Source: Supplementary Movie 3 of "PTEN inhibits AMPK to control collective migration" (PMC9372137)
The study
The authors examine how the tumour suppressor PTEN and the metabolic kinase AMPK relate to collective cell migration and invasion, using rat astrocytes in wound-healing assays, endothelial cells in zebrafish embryos, and human glioblastoma cells grown as spheroids.

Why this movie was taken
It tests an AMPK inhibitor on cancer cells that lack PTEN. U3013 cells, a primary patient-derived human glioblastoma culture, were grown as spheroids about 100-200 µm across and embedded in 50% Matrigel. Two fields are shown side by side: left, DMSO (vehicle control); right, Compound C (CC, also called Dorsomorphin, an AMPK inhibitor; listed at 10 µM for glial cells). Imaging is phase-contrast with no fluorescent marker; the bright mass in each panel at the start is the spheroid. One image every 15 min for 24.5 h; the clock at top right reads hours:minutes, 00:00 to 24:30. Scale bar 100 µm (bottom right).

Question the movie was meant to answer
How do cells of the spheroid behave in the surrounding gel over a day, and does the behaviour differ between DMSO and Compound C?

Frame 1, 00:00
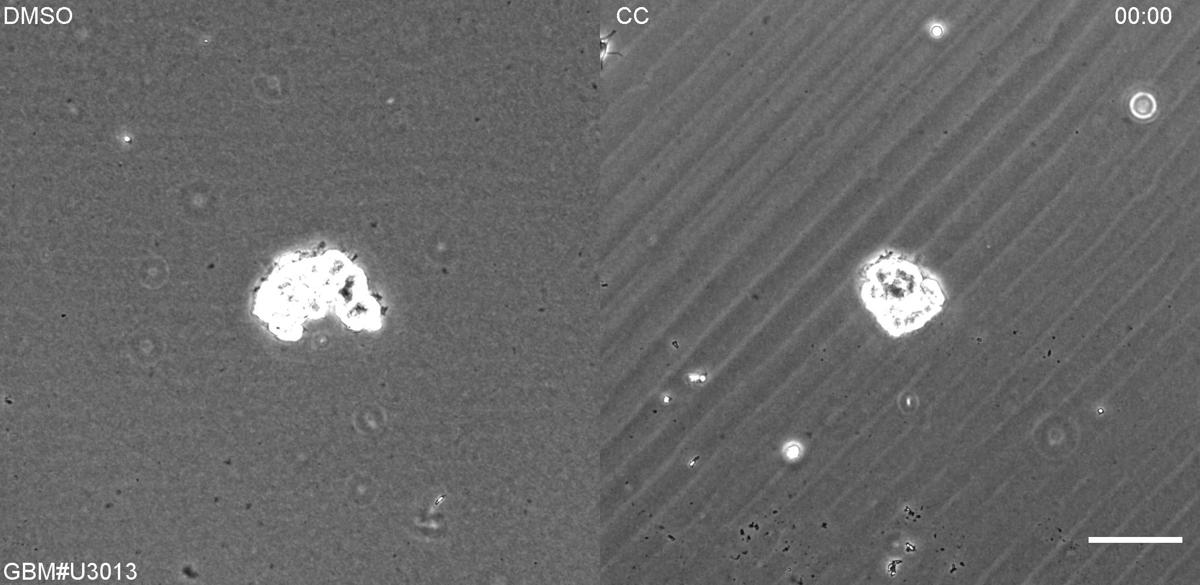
Each spheroid is a clump of PTEN-deficient human glioblastoma cells held together by cell-cell adhesion and surrounded by Matrigel, a gel rich in laminin and collagen IV. In other work, glioma cells invade such gels by extending actin-driven protrusions, gripping the matrix through integrins, pulling with actomyosin and sometimes digesting the gel with proteases. They leave singly or as strands that stay in contact. PTEN normally removes PIP3 and so restrains PI3K-Akt signalling; without it, that brake on motility is lost. AMPK senses low cellular energy and can also influence the cytoskeleton, so the experiment asks whether invasion by these cells depends on it. Compound C also inhibits other kinases, including BMP type I receptors (PMC3454318), so any effect will not by itself prove a role for AMPK.

At the start, both groups of cells are compact and invasion has not clearly begun: their thick, rounded masses refract strongly, and no strands or escaped cells extend into the gel. Small dark, in places forked irregularities sit along the control's convex rim and along one edge of the treated spheroid; they are probably first short protrusions, though debris cannot be excluded yet. The control spheroid is lobed and about 140 µm across, whereas the treated one is rounder and nearer 90 µm, so it probably starts with fewer cells, which matters when comparing their later spread.

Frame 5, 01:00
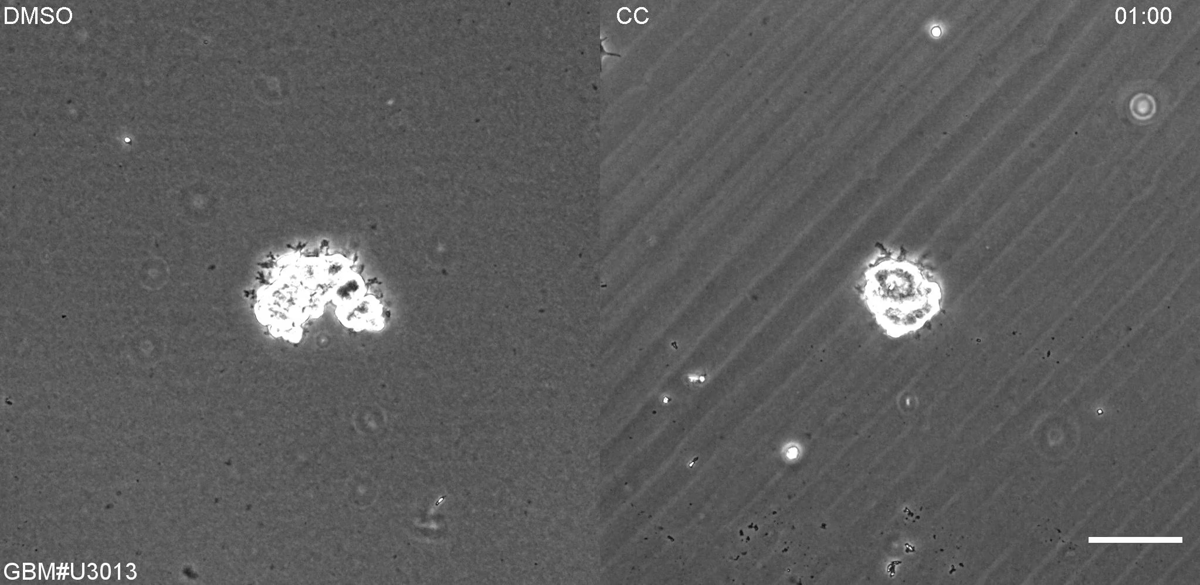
The outer cells of both spheroids have begun probing the gel, the first step toward invasion. Over the hour, dark, thin and sometimes forked protrusions lengthen from the rim to roughly 10-20 µm, some already visible by 00:30. This supports reading at least some of the control's initial irregularities as short protrusions rather than debris. Growth on this timescale fits actin polymerisation pushing the membrane outward, probably with integrins testing the matrix for grip, though neither is labelled here.

Control cells extend many protrusions along the spheroid's outer, convex edge; treated cells make fewer, mainly on one side, but have less rim to make them from. Compound C therefore does not prevent protrusion from starting, at least this early; how long the drug had been present is unknown. No cell body has clearly left either spheroid. The interiors look less uniformly bright, perhaps because cells are rearranging or flattening, but a slight focus change could contribute.

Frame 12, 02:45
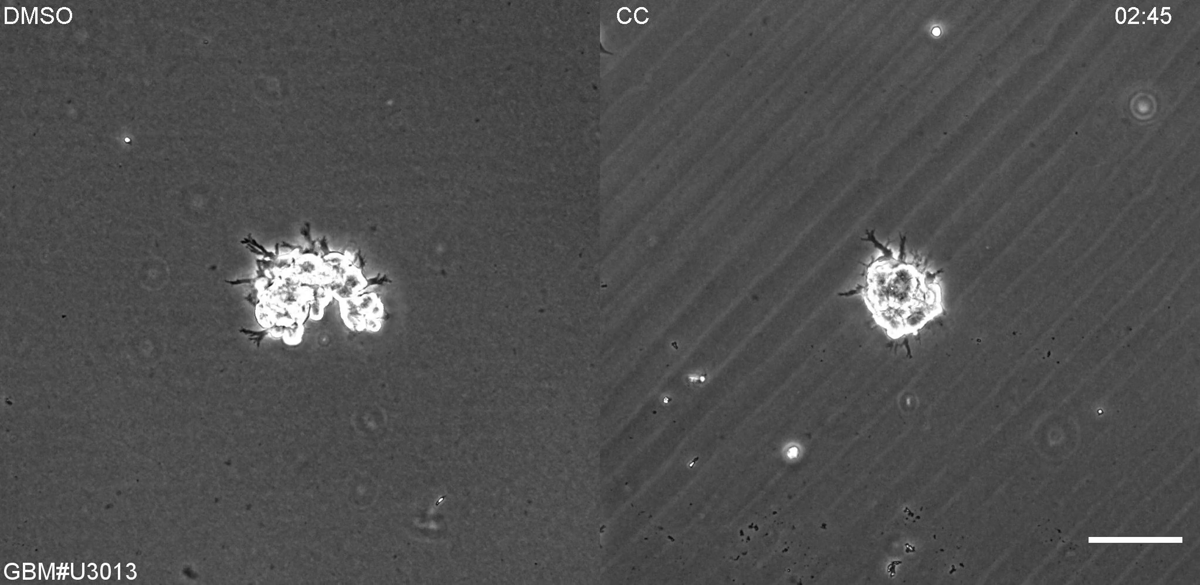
The outer cells of both spheroids are turning short, exploratory protrusions into longer processes that reach into the gel. The longest now extend about 25-35 µm from the rim, with forked tips, especially on the control. Several persist and lengthen over successive images, so some contacts with the matrix are probably being stabilised, by integrin adhesion and perhaps microtubule entry, while neighbouring short ones are lost or merge. Branching lets a cell sample several paths before committing its body to one.

Cells under Compound C do this about as well: one process was already lengthening by 01:15, and others now project from several sides, so the earlier one-sided pattern no longer holds. The drug has not visibly blocked elongation or branching.

No cell body has escaped either mass, so this is still anchoring and probing. Individual rounded cells are easier to distinguish in the control, where one bulges into the cleft between lobes, suggesting rearrangement or loosening, although focus may contribute.

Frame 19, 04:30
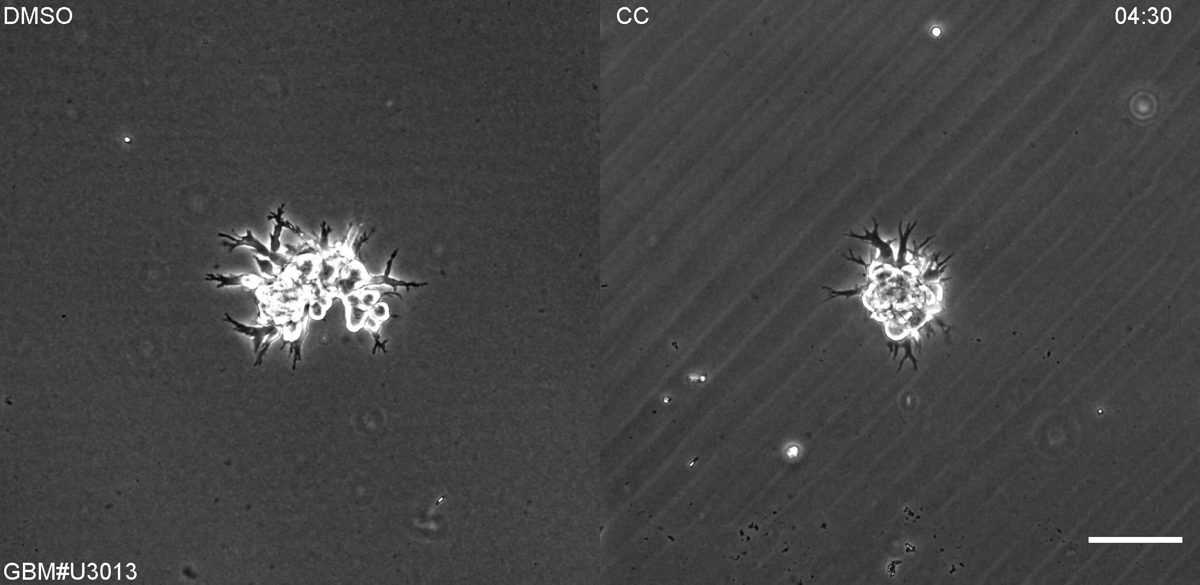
The outer cells are shifting from probing to committing themselves to the gel: their processes have become thick, tapering trunks with forked tips, so more cytoplasm has probably moved into them. In the control, the longest now reach roughly 45-60 µm beyond the rim, and by 04:00 a rounded cell body bulges outward at the base of one. This fits a cell pulling itself along an anchored process by actomyosin contraction, although pushing by neighbours could contribute. The smaller lobe, nearly bare before, sends out its own forked process by 04:15.

Cells under Compound C also thicken and branch their processes, now around much of the rim, with the longest about 40 µm. Their central mass stays compact, whereas the control's outline is loosening. This may be the first hint of a difference in body movement rather than protrusion, but the treated spheroid is smaller, so it remains tentative. No cell has detached in either.

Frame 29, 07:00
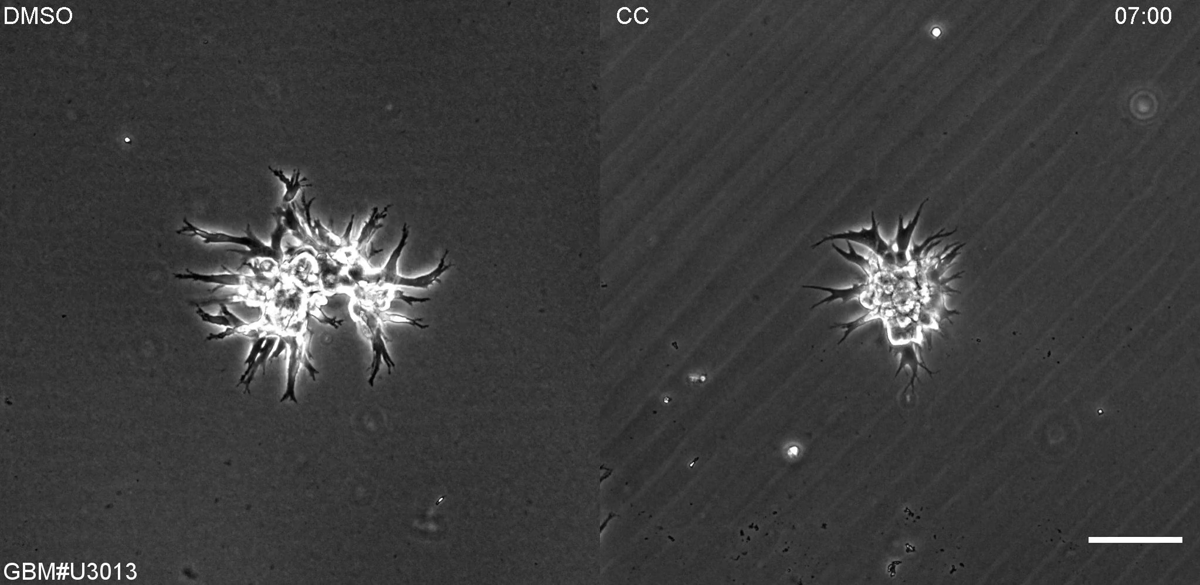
Control cells are now drawing their bodies out along the anchored trunks, so invasion has begun as connected strands. The tips reach about 70-90 µm beyond the central mass, and the rounded cells of the smaller lobe lose their outline from about 06:15 as processes extend there, so these cells are probably elongating into the gel. The most advanced cell, on the convex side, keeps a forked front but by 07:00 is joined to its trunk by only a narrow neck. Its rear may be contracting before release, or a neighbour may be following; it has not clearly separated.

Cells under Compound C also advance, to about 60 µm, but their processes have become smoother and more pointed, with fewer forks and broad bases, while the mass stays compact. Its fronts gain roughly 15-25 µm against 30-40 µm in the control. Because advance per front depends less on cell number, this strengthens the hint of slower invasion, perhaps through weaker tip protrusion or traction, although a single spheroid per condition cannot settle it.

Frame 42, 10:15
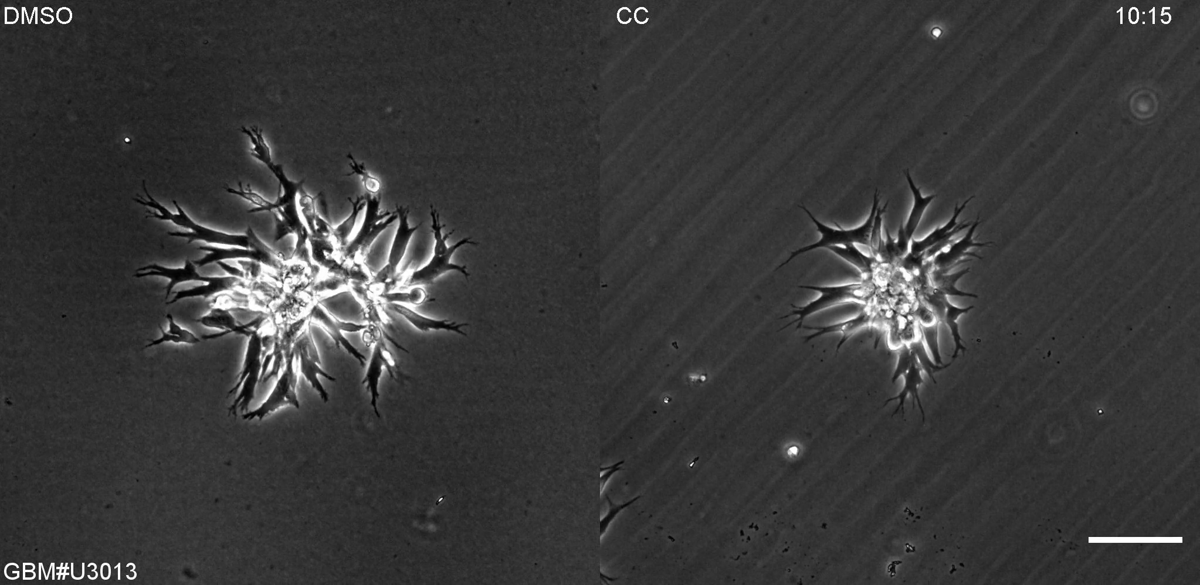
Control cells are now leaving the spheroid in numbers, mostly as branching strands and a few singly. Domed cells in both lobes have given way to elongated bodies, so fronts gain roughly 30-55 µm. The necked lead cell did not detach: by 10:15 a thicker trunk has filled in behind it, supporting a following neighbour. Another cell, below the main strands, now lies apart from the mass with processes at both ends, probably the first release. Near the smaller lobe, a forked cell's body draws into a bright ball from about 08:30 and its link backward is now hard to trace. It may be retracting its rear or rounding for mitosis, as several transiently rounded cells elsewhere might be.

Cells under Compound C advance about 20-30 µm on smooth, pointed, broad-based processes, while a compact core persists and none detaches. Processes from neighbouring cells also enter the treated field, so the drug permits invasion but may slow dispersal.

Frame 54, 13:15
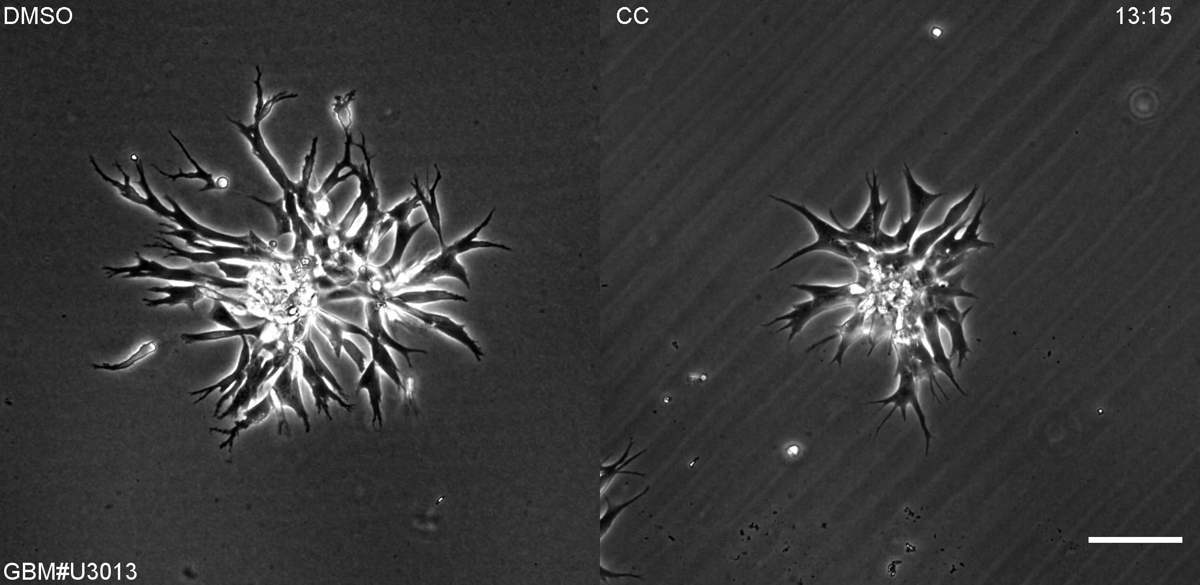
Control cells are now completing the break from the spheroid, and the slow step is freeing the rear. The first released cell swaps its forked, two-ended shape for a single leading process and a rounded rear by 12:15, then moves farther out. Another, toward the convex side, trails a thin tether from about 11:45; by 13:15 its body is a bright ball behind a forked front and the link is barely traceable. This fits actomyosin pulling the rear forward as old adhesions release. The forked cell that balled up at 08:30 does not stay round: it lengthens between about 11:00 and 12:00, balls up again at 12:15 and narrows once more near 13:00, with no visible daughters. Such repeated shortening while the front advances fits cycles of rear contraction better than mitosis. Processes from two strands meet behind it and follow. Connected strands advance about 35-65 µm.

Cells under Compound C mostly advance about 10-20 µm, with a few fronts near 35 µm, and none detaches. Their core is no longer compact: rounded cells give way to elongated ones, so the drug seems to delay loosening rather than prevent it.

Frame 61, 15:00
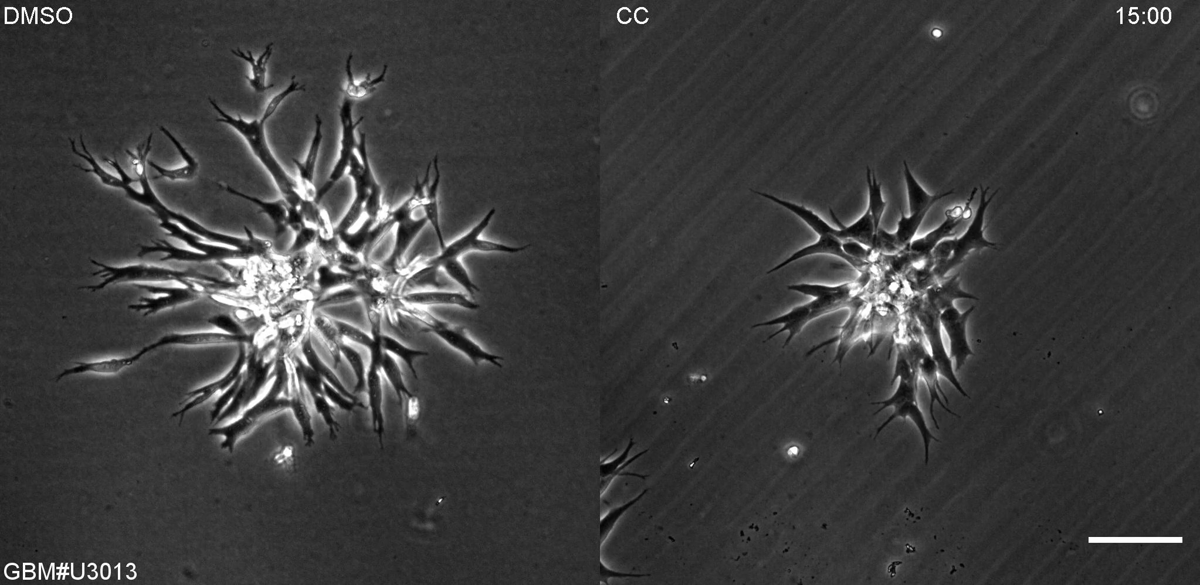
Control cells are now both breaking away and following one another. The first released cell advances about 40 µm, while the strand behind it lengthens along almost the same line and appears to touch its rear by 15:00. The leader may have opened or marked a track in the gel, so release need not be permanent. Another follower closes on the balled-up lead cell beyond the convex side. That lead looks two-lobed from about 14:45, which could be a division or one folded body. The neighbouring lead cell's forked front separates from its strand by 15:00, and the cell that had trailed a tether draws its ball in as it shifts outward. On the side away from the convex edge, a bright cell emerges from the rim and travels roughly 45 µm in about 1.25 h, among the fastest moves so far; it may lie at a different depth.

Under Compound C, fronts gain about 10-20 µm and none detaches. One outer cell rounds up at 14:15 and becomes two adjacent bright bodies by 15:00, probably a division. If so, treated cells can still complete mitosis, making general toxicity a less likely explanation for their slower dispersal.

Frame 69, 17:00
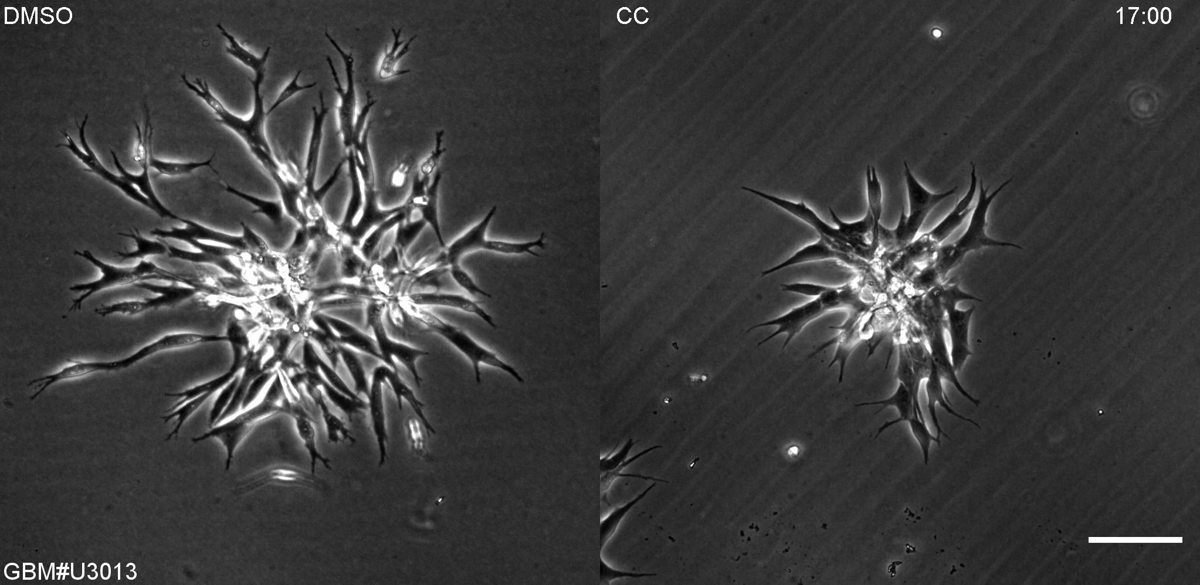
Control cells are breaking contact and remaking it, so invasion here alternates between single cells and strands. On the branched strand, a stretched side cell frees its rear and draws into a ball near its own front by 15:45. It re-extends from 16:15 without visible daughters, favouring rear retraction over mitosis. Nearby, the separated lead cell again appears joined end to end with its followers by 17:00, supporting the idea that release is reversible. Beyond the convex side, the two-lobed lead becomes one elongated body by 16:15, so division is not supported; it moves over 40 µm clear while a strand advances alongside. Another round-bodied cell leaves the strands behind a forked front by 16:45. The fast cell on the opposite side blurs, so it is probably moving in depth, making its speed hard to compare.

Under Compound C, the two presumed daughters flatten and elongate by 15:45, strengthening the division reading and showing that adhesion and spreading still work. A second cell, at the edge of the core, rounds by 15:15 and is cleft in two by 16:00, another probable division, and others round nearby. Most fronts gain 0-15 µm, with one near 30 µm, and none detaches; the limitation still looks like sustained advance and release.

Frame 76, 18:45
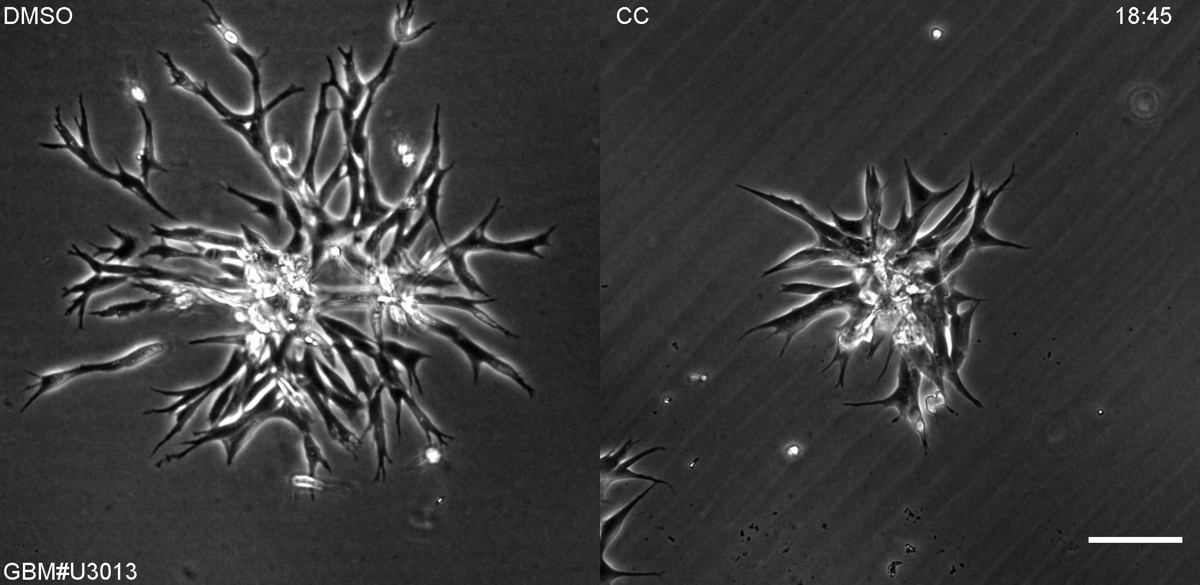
Control cells are still breaking and remaking contacts, and some now change direction or divide. The long strand that led out near the first released cell's side of the spheroid thins at its base and is free by about 18:30, leaving a rounded rear, which fits adhesion release and contraction. On another strand, a forked side cell collapses back toward its trunk within about 30 min, and a new process extends from the same place by 18:15, so a branch can be abandoned and retried. Nearby, the round-bodied cell moves roughly 60 µm outward while a side cell withdraws its process and lines up behind it, probably following its track. Beyond the convex side, a strand catches up with the lead cell by 17:45. In that strand, a cell rounds at 17:45, shows a single bright bar at 18:00 and parallel bars at 18:15, then re-spreads by 18:45: probably metaphase followed by anaphase.

Under Compound C, two neighbouring cells on the same group of processes divide in turn, probably: one rounds by 17:30 and is two bodies by 18:30, the other rounds by 18:00 and is cleaving at 18:45. The front there slips back as its cell rounds. Other fronts gain only 0-10 µm and none detaches. Continued division makes general toxicity or a cell-cycle block a less likely cause of this near-stalled invasion.

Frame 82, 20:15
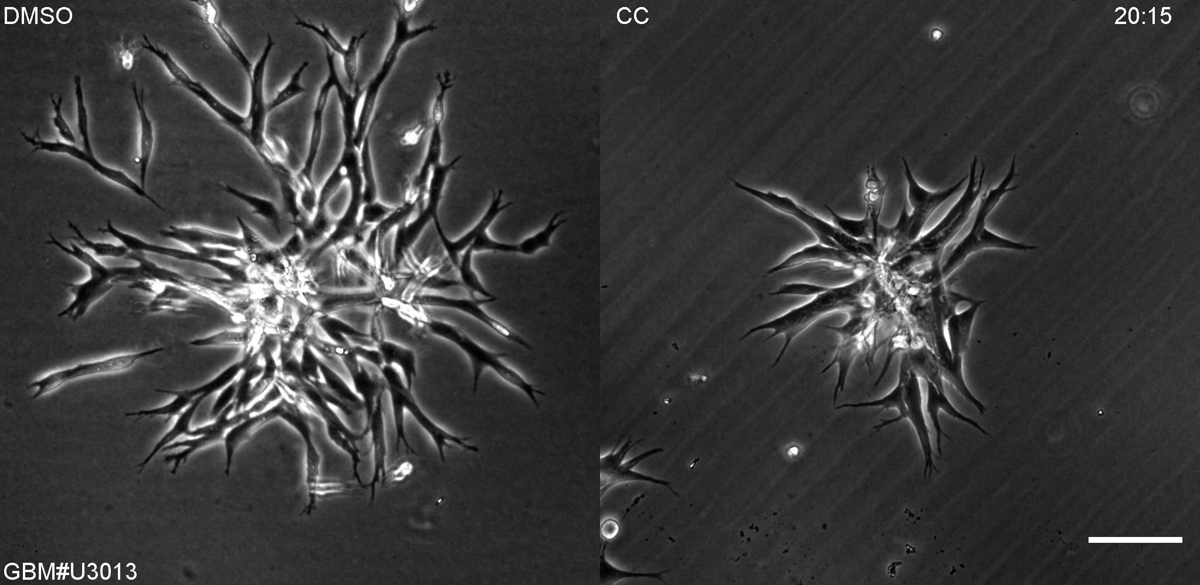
Control cells continue to divide while they invade, including away from the spheroid. The leader of the strand freed by 18:30 rounds at its tip by 19:15, looks double by 19:45 and has re-elongated by 20:15. Its front gains nothing meanwhile, which fits mitosis pausing migration rather than rear retraction. A cell beside the branched strand has been round for over two hours and blurs around 20:00 without resolved daughters, so it may have shifted in depth rather than divided. The round-bodied lead cell shows parallel bars from 19:15, but it may simply be out of focus. Nearby, a forked side cell loses its link to the trunk by 19:45 and regains it soon after, so contacts remain reversible. Many fronts advance about 10-35 µm, and several leaders reach the field edge.

Under Compound C, a cell on an outer process rounds at 19:00, appears as two adjacent bodies at 19:45 and flattens by 20:00, while another rounds by 19:30 and forms two stacked bodies by 20:15; both are probable divisions. The earlier daughters re-spread, and the front there gains about 25 µm. Elsewhere advance is 0-10 µm and none detaches, so dispersal remains more affected than proliferation.

